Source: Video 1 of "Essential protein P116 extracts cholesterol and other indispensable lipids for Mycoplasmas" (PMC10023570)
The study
The authors examine the structure and function of P116, a protein of this small, wall-less human pathogen that was originally reported to contribute to host-cell adhesion. Part of the work tests antibodies on living cells growing on a slide.

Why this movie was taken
It is one of three time-lapse films: antibodies against the adhesion protein P1 (this one), antibodies against P116, and a control. M. pneumoniae (strain M129 in the methods) grew on a chamber slide and was filmed at 37 °C in PBS with 10% serum and 3% gelatin. Polyclonal mouse anti-P1 serum was dispensed into the well during filming, after about the first 60 s according to the methods; one or more blank frames mark the addition. Single greyscale panel, apparently phase contrast, with no fluorescent marker. Images were taken every 0.5 s and are shown at 20 per second; the methods give 10 min of observation, but the exact span of this file is uncertain, and some frames are repeated. No scale bar is given.

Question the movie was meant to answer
How do attachment to the slide and movement of the cells compare before and after anti-P1 antibodies are added?

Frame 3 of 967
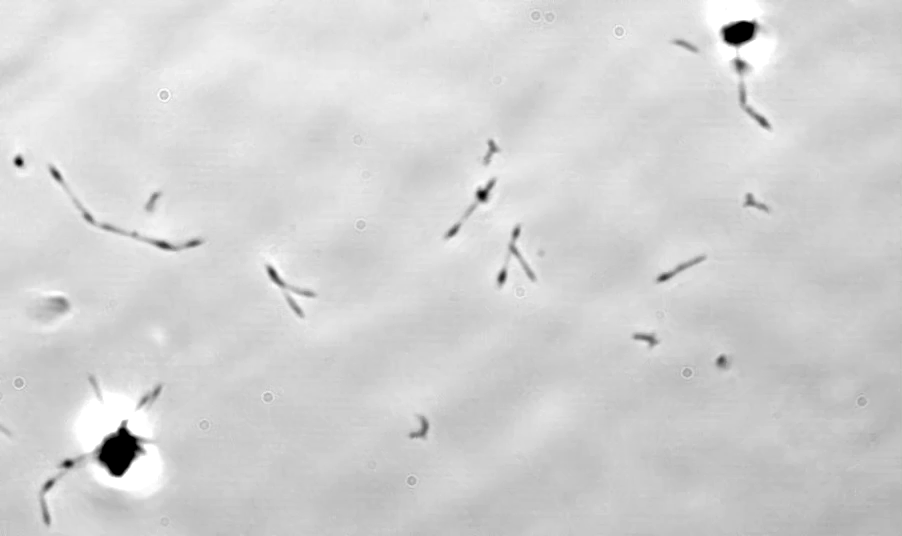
These are *Mycoplasma pneumoniae* cells on a slide. They lack a cell wall, so an internal cytoskeleton and the membrane set their slender shape. At one pole, each cell normally builds an attachment organelle, a protrusion around a protein core whose surface is studded with the adhesin P1 in complex with P40/P90. In other work, this complex binds sialylated glycans, which on a slide probably come from adsorbed serum glycoproteins. Cells glide with the organelle leading, presumably through repeated cycles of binding, pulling and release, so P1 serves both grip and movement. Anti-P1 serum will test whether cells stay attached and keep gliding once antibodies engage this adhesin.

This early frame should precede the serum, and the population looks attached: most thin cells lie flat in one focal plane. Some are single short rods, while others form chains or forked groups with dense swellings along thin filaments, probably cell bodies still joined after division or cells touching. Two thick, phase-dark masses with filaments radiating from their edges are probably cell aggregates, with peripheral cells spreading onto the slide. The attachment organelles cannot be identified with confidence at this resolution, and one frame cannot show which cells are gliding.

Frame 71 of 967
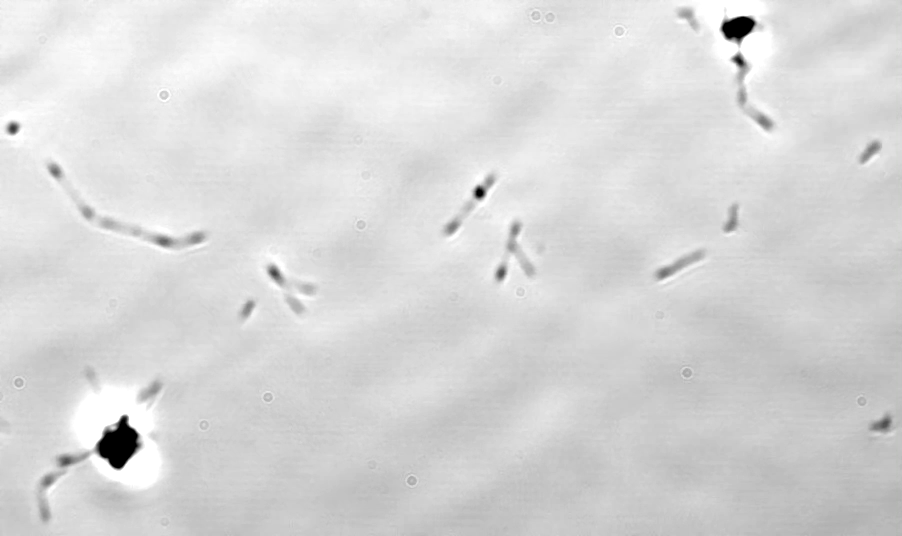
The single cells are gliding, so the adhesin is supporting both grip and movement before any sign of serum addition. One short cell beside the long chain follows a curved path over about ten body lengths in roughly half a minute, crosses the forked group without getting caught and continues past it. Another leaves the central rod, turns and travels past the upper aggregate. Neighbours take different, often curving courses while staying near the same focal plane, which argues against flow or loose drift and fits cells pulling themselves along by binding and releasing surface glycans.

Grip is not perfect even now. Near the start, a compact dark cell below the long rod, probably tilted or already loose, blurs within about 2 s (nominal) into a faint ring that drifts away, so a cell can leave the slide without antibody.

The chain, forks and longer rods hold their positions. They are probably linked or dividing cells whose organelles anchor or pull against one another; in other work, cells building a second organelle pause gliding. Their softer outlines reflect a small focus drift, not detachment. This gives two baselines for the antibody: moving singles and anchored groups.

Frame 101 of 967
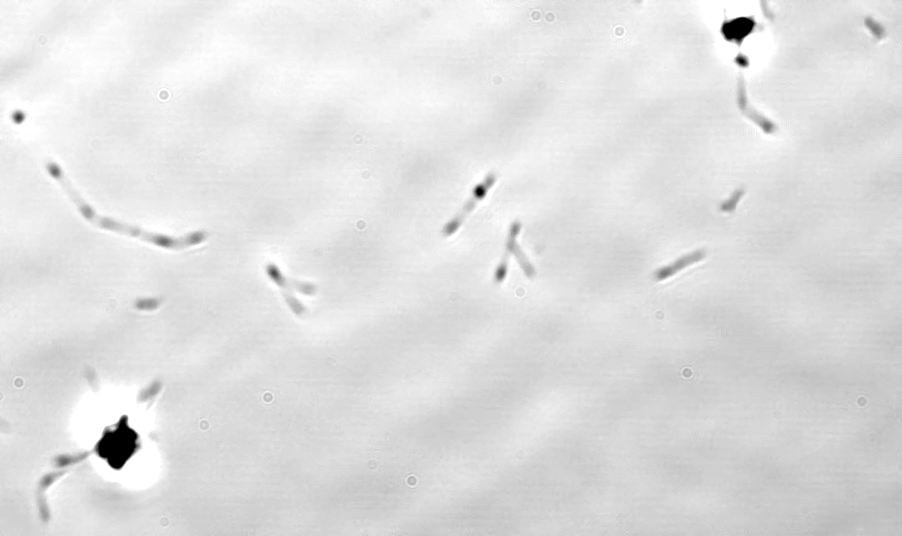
Adhesin-driven gliding continues with no sign of serum yet, and the cells' shapes now hint at how they steer. The short rod beside the nearer forked group covers roughly a body length every 3 s (nominal time) on an arc that finally turns toward the long chain. The cell near the upper right glides away toward the field edge, changing heading as it goes.

Between them, a small three-pronged cell swings through most of a tight loop, reorienting as it travels but hardly leaving its place. This is probably uneven pulling, perhaps by two attachment organelles on one body or by daughters not yet separated, though the organelles are not resolved. Below the upper aggregate, a small cell that had glided in and settled along the filament climbs it, passes the aggregate and leaves on the far side, so the filament looks thin again. It was a visitor, not a member of the group, and its own traction outweighed any binding to the filament.

The long chain, forked groups and longer rods stay anchored, so grip without travel persists alongside gliding.

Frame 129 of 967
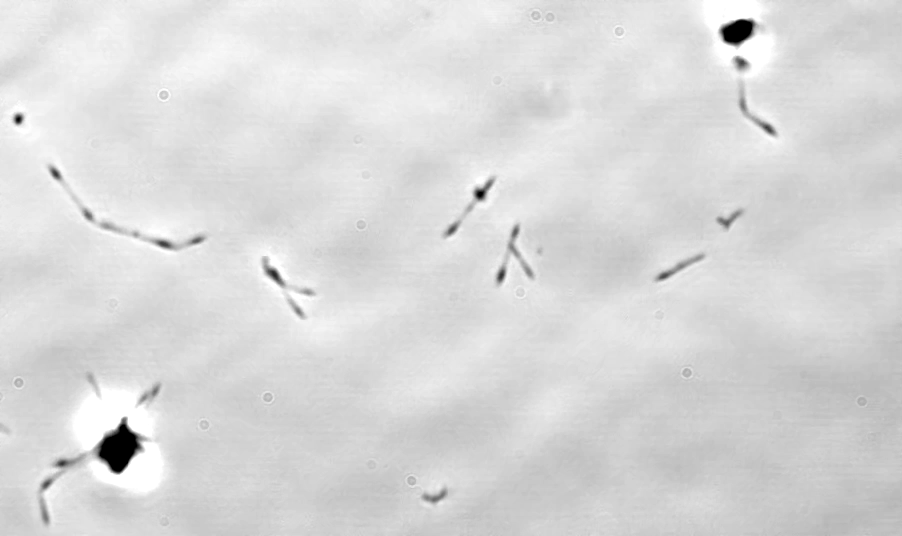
Adhesin-driven gliding continues, still with no sign of serum, but a second cell now loses its grip. It enters beside the upper aggregate, glides away as a sharp short rod, then blurs to a faint smudge and shifts faster just as the attached cells come into better focus. It has most likely lifted off the slide and is drifting, so baseline attachment can fail without antibody, as expected if gliding depends on reversible glycan bonds.

The three-pronged cell completes another turn in about 14 s (nominal) and ends near its start, which strengthens the case for persistent asymmetric pulling over random reorientation. A bent cell gliding in from the lower edge also arcs. The short rod passes the end of the long chain and meets the swollen end of the forked group; whether it will stick is unclear.

The anchored groups keep their positions. Their restored outlines show dense bodies joined by thin links, supporting focus drift as the cause of the earlier softness.

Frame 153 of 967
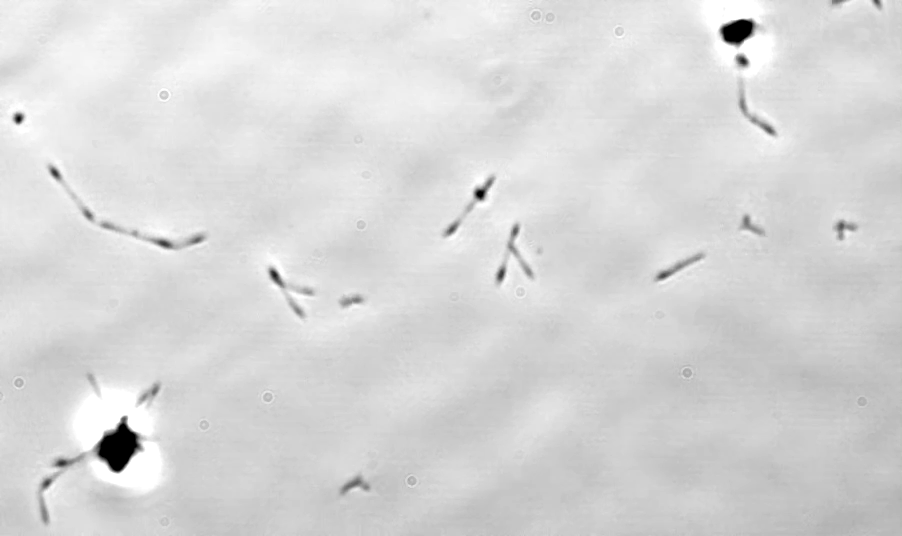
Adhesin-driven gliding continues without any sign of serum, and contact with neighbours does not trap a moving cell. The short rod that met the forked group's swollen end travels along or across it, merges with one prong, then leaves from the prong's tip, gaining about four body lengths in 12 s (nominal). The group stays put, so any cell-to-cell binding here is weaker than the rod's pull on the slide.

The bent cell makes a broad U-turn along the lower edge, and the three-pronged cell keeps turning with little net travel. A second branched cell enters from the right and moves steadily inward, so a branched shape does not by itself condemn a cell to circling; how its organelles are arranged probably matters.

The out-of-focus smudge wanders erratically, reversing direction, as expected of a detached cell diffusing above the slide rather than being carried by flow. The attached cells' smooth paths therefore look self-propelled.

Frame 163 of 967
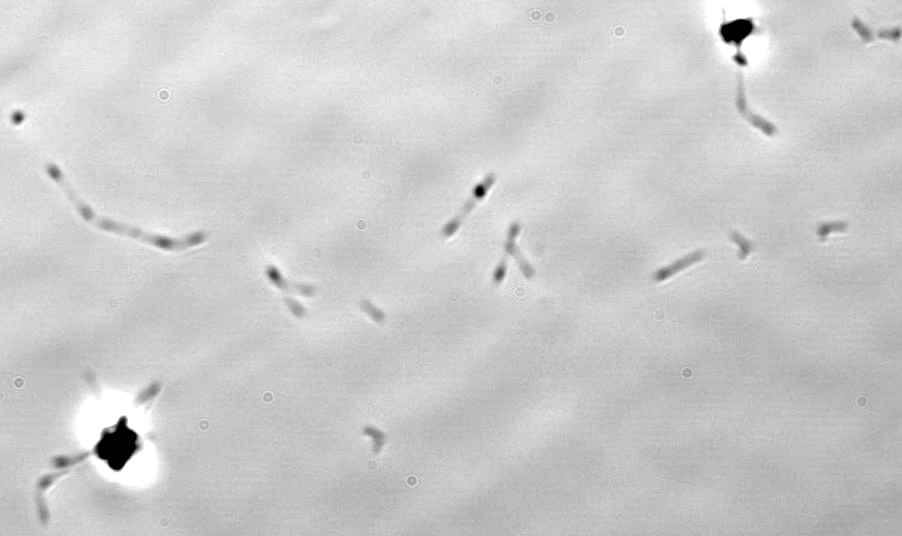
The serum has probably just been added, since blank frames fall in this interval, but the cells still hold and glide, so P1 is not yet blocked to any visible degree. The short rod beyond the fork turns and advances about a body length, the bent cell climbs roughly two body lengths from the lower edge, and two rods enter near the upper aggregate. The three-pronged cell rotates again, and its branched neighbour creeps inward. These differing headings argue against cells being swept along by the added fluid.

The long chain, forks and longer rods keep their places. All attached cells soften together, and the fork's lower prong seems cut off, which fits a focus shift from the addition rather than detachment or separation.

A delay is plausible: antibodies must mix through the gelatin-thickened medium, then occupy enough P1 to disrupt its binding cycle. Early movement therefore cannot show that the serum is ineffective.

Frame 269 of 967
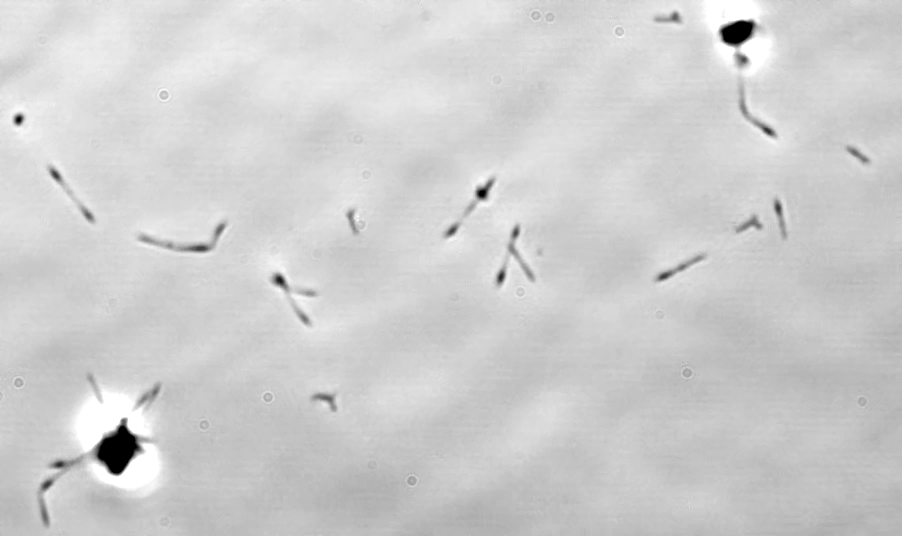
The cells still grip and glide for nominally 50 s after the probable serum addition, so too little P1 seems blocked to stop the binding cycle. The short rod sweeps back through a wide loop, passes the fork's swollen end and leaves, while the bent cell keeps circling below. The two branched cells by the long rod meet, shuffle close together and separate, and another small cell crosses the upper aggregate's filament and glides off. No attached group lifts away.

The long chain does break. A gap opens at its thin link within the first 20 s and widens to several cell widths; the upper segment stays put while the other moves away and its far end bends upward. That asymmetry suggests active pulling at the free end against an anchored partner, probably traction completing the separation of daughters, though cells merely touching could also part. One break cannot be credited to antibody.

The fork's lower prong is continuous again in sharp focus, confirming it never separated.

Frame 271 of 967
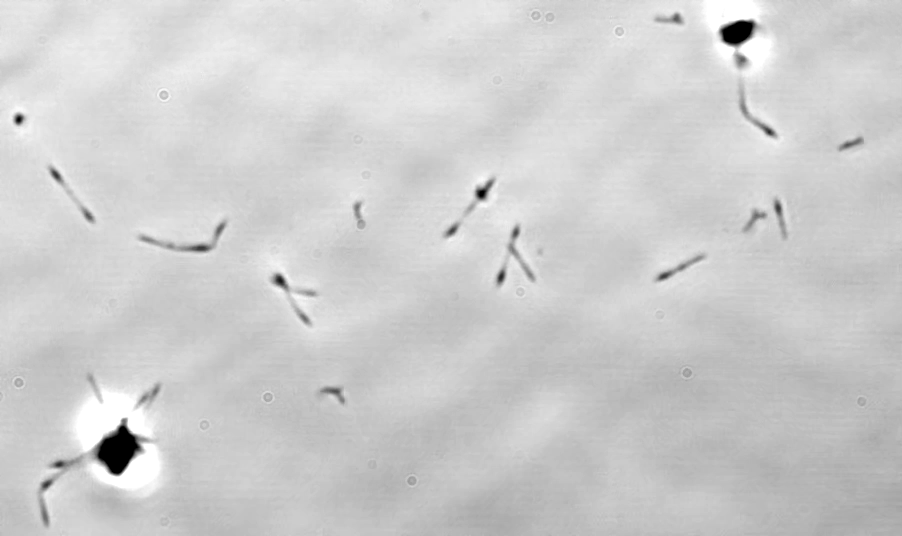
Over roughly one second (nominal), the small cells keep gliding and the anchored groups keep their grip, so the serum still has no visible effect on attachment. The bent cell below the fork advances about a third of a body length, close to the pace seen before serum, and the small cell above the fork also edges forward while changing its curve.

Turning is the quicker motion. The short rod below the upper aggregate swings by about 50°, one end shifting little while the other sweeps through most of a body length. One pole probably holds, perhaps through its attachment organelle, while the rest of the body is only loosely attached. The branched cell beside the long rod also rotates nearly in place. Weakening grip could produce such pivoting, but cells turned in place before serum too, so this is not evidence of antibody action.

The broken chain's two parts hold their new positions, so each still grips the slide independently.

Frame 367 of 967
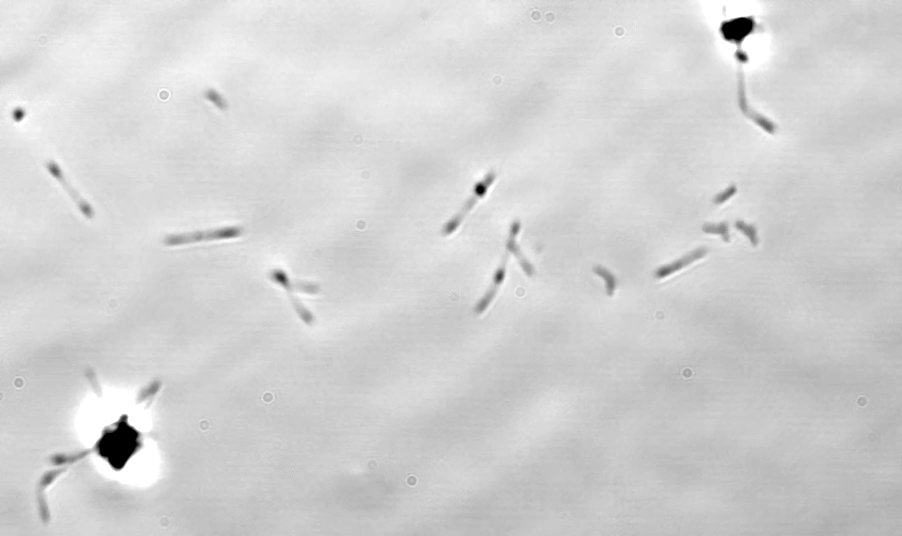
Gliding traction pulls another cell off the broken chain, so nominally 100 s after the probable serum addition, P1-dependent grip and pulling both still appear functional. The chain's upturned end separates as a short rod, lingers beside it, then glides away faster, travelling several body lengths. The part left behind slides a short way and straightens, as expected of a flexible, wall-less cell relieved of a sideways load. This strengthens the idea that the bent end was pulling, perhaps completing division.

The bent cell reaches the central fork, slows in contact with it and leaves on the other side, so contact hinders without capturing. The small cell passes along the central rod and now seems to lie end to end with the fork's lower prong, which looks longer; this is probably contact, not growth. Beside the long rod, two branched cells and a newcomer touch and part. The outlines soften together, suggesting focus drift, and no anchored group lifts away.

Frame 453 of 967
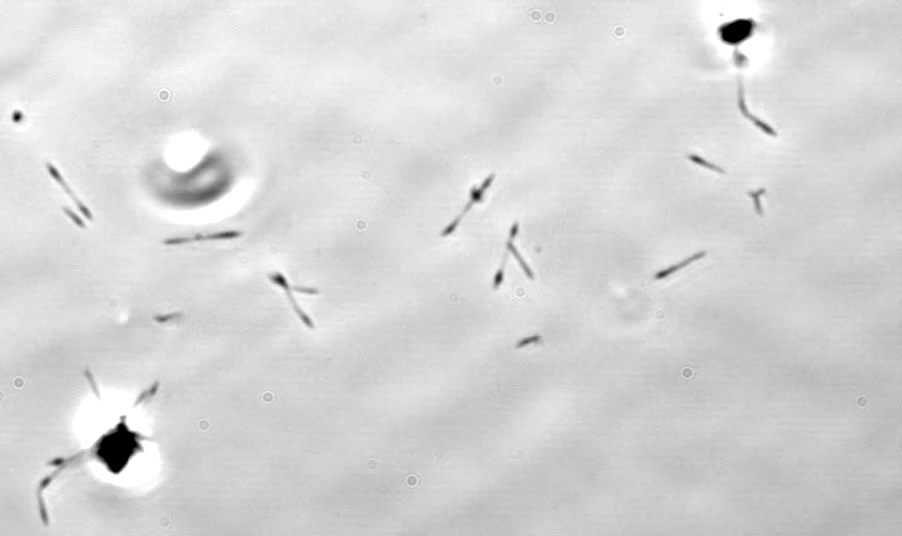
The first small cells since serum lose the slide, nominally about 145 s after the probable addition, while others still grip and travel at the earlier pace. At the central fork, the bent cell loops back, meets a second cell at the other prong, glides clear of it and then lifts off: within about 2 s it goes from a sharp curved body to a blur, then a faint drifting ring. Seconds later a cell projecting from the side of the upper aggregate also blurs away. Two losses so close together fit P1 beginning to be blocked, but cells lifted off before serum too, so this is only suggestive.

The second cell stays sharp and glides on below the fork. The small cell end to end with the fork's lower prong leaves and glides about ten body lengths toward the lower aggregate at a steady body length every 3 s or so, so its binding cycle is intact. The prong shortens again, confirming contact rather than growth. The upper-left cell turns, reaches the leftmost rod and slides along it. One cell above the long rod barely travels for almost half a minute while its branched neighbour keeps turning, which could be early blocking or an ordinary pause.

A large refractile body drifts in above the slide, perhaps a loose aggregate or debris. The anchored groups do not follow it, so their grip persists.

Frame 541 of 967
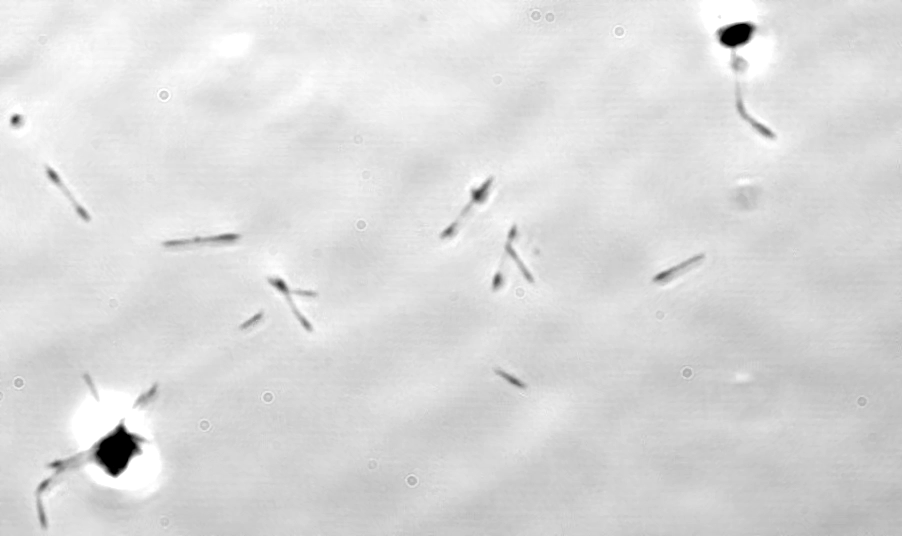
The free-moving cells are now losing grip or stalling while the anchored groups hold, nominally 190 s after the probable serum addition. Near the upper aggregate, the two small cells touch and part. One glides to mid-field, tilts, and within about 2 s blurs into a faint ring that wanders off: it has lifted off the slide. Its partner keeps turning in place, then blurs away equally abruptly. Below the fork beside the central rod, the cell left there when the bent one detached glides at full pace in a short curve, slows, then barely moves for about 20 s as a straight rod. On the left, one cell glides out at the field edge, and the other still advances toward the fork beside the broken chain, slowing to roughly half to two-thirds of the pace of single cells before serum.

Together with the losses just before, this is what would be expected if antibody occupies enough P1 to interrupt its binding cycle. Stalling at a fixed spot is newer than detachment, which also occurred before serum, so the link is still tentative. The groups stay put even as the refractile body drifts over the fork beside the broken chain, probably because multiple attachment sites share the load.

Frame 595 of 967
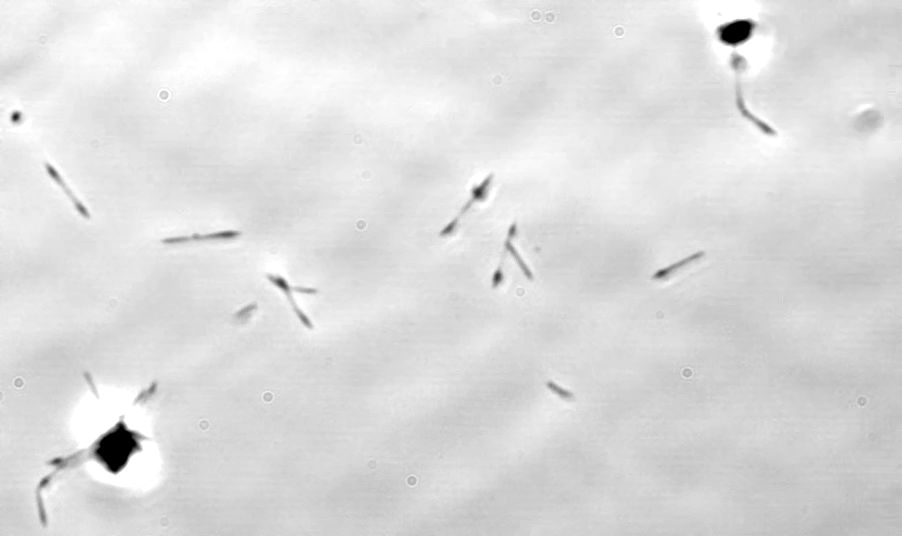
The last two free-moving cells in view drop from gliding to hanging on by one pole, nominally 3.5 min after the probable serum addition, which strengthens the case that antibody is interrupting the P1 binding cycle. The cell near the fork beside the broken chain first touches the swollen end of that fork, then falls back by about half a body length and stops. From there one of its ends keeps to the same spot while the rest of the body swings to different sides and tilts out of focus, even after the fork is sharp again. It is no longer travelling: it is tethered, and the body is probably rocked by thermal motion.

The rod below the other fork shifts about a body length in 9 s, less than half the earlier pace of single cells, then slows further. It then tips up abruptly, appearing as a dark end-on spot and as a fan of shapes around one fixed end before lying flat again. Before serum, the three-pronged cell also turned almost in place, but no point of it stayed still; a fixed pivot is new, and fits a few surviving bonds at one pole with too few free adhesins to pull the cell onward.

Several blurred bodies drift above the slide, perhaps including released cells. The anchored groups still do not move; more contacts, or less accessible P1, could delay their release.

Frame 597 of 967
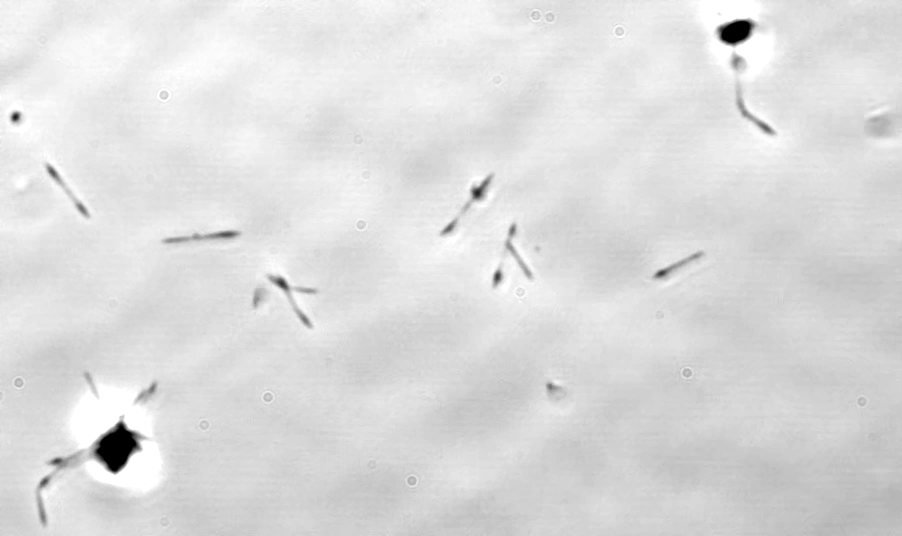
Both remaining small cells hold the slide by one pole only, and this single second (nominal) shows both swinging about that hold. The rod below the fork beside the central rod keeps its end nearer that fork in place and in focus as a dark point, while the rest of the body shortens to a faint smear beside it. The cell has swung upward on its last bonds, perhaps at the attachment organelle, as it did a few seconds ago before lying flat again. Antibody occupying most P1 could leave such a tether, though this moment alone cannot show the cause.

The cell near the fork beside the broken chain does the same more widely. Its body pointed away from the fork and now points to the other side, so its centre shifts by about half a body length, but the end nearest the fork has hardly moved. That is a flip about a fixed point, not renewed gliding, and thermal motion of a body held at one pole would produce it.

The forks, long rods and aggregates do not shift, so their grip still outlasts that of the small cells.

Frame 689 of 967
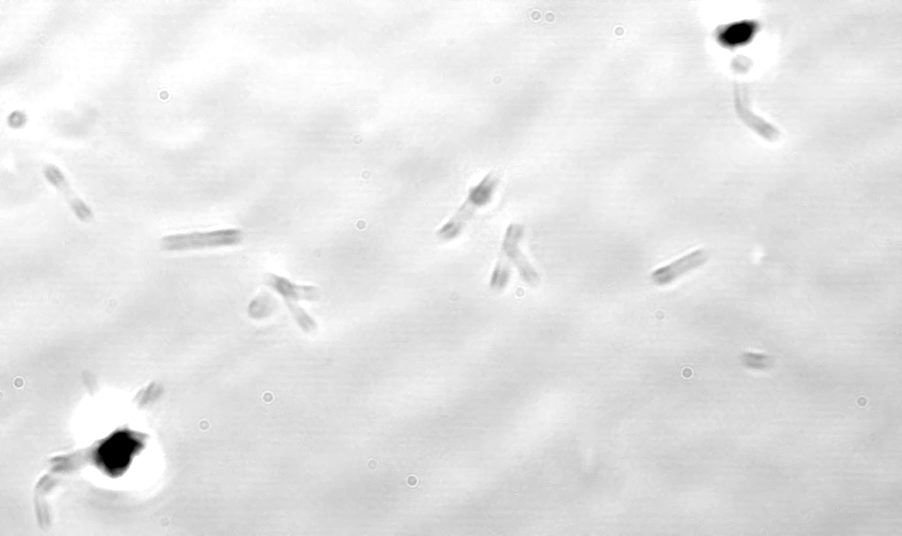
The small cells now hold on only intermittently, about 4.3 min (nominal) after the probable serum addition, as expected if few P1 adhesins remain free to bind at any moment. The cell near the fork beside the broken chain stays pinned at one spot for about 45 s while its body keeps changing direction, lying flat at times and then appearing as a small ring, which fits a cell standing on one pole and rocked by thermal motion.

The lower rod recovers first. It lies flat again and glides smoothly to a prong of the fork beside the central rod, covering the last ten seconds or so at about two-thirds of the pace seen before serum, so enough P1 was still free to complete binding cycles. It rests against the prong for about 8 s, then tilts and within about 2 s blurs into a faint ring: it has detached. Below the long rod, a loose cell drifts in and touches down as a sharp short rod, blurs off again, touches down twice more and finally stays, so the slide can still be rebound, at least weakly. It does not glide after landing.

The anchored groups do not move; their doubled outlines at the end are defocus, not division.

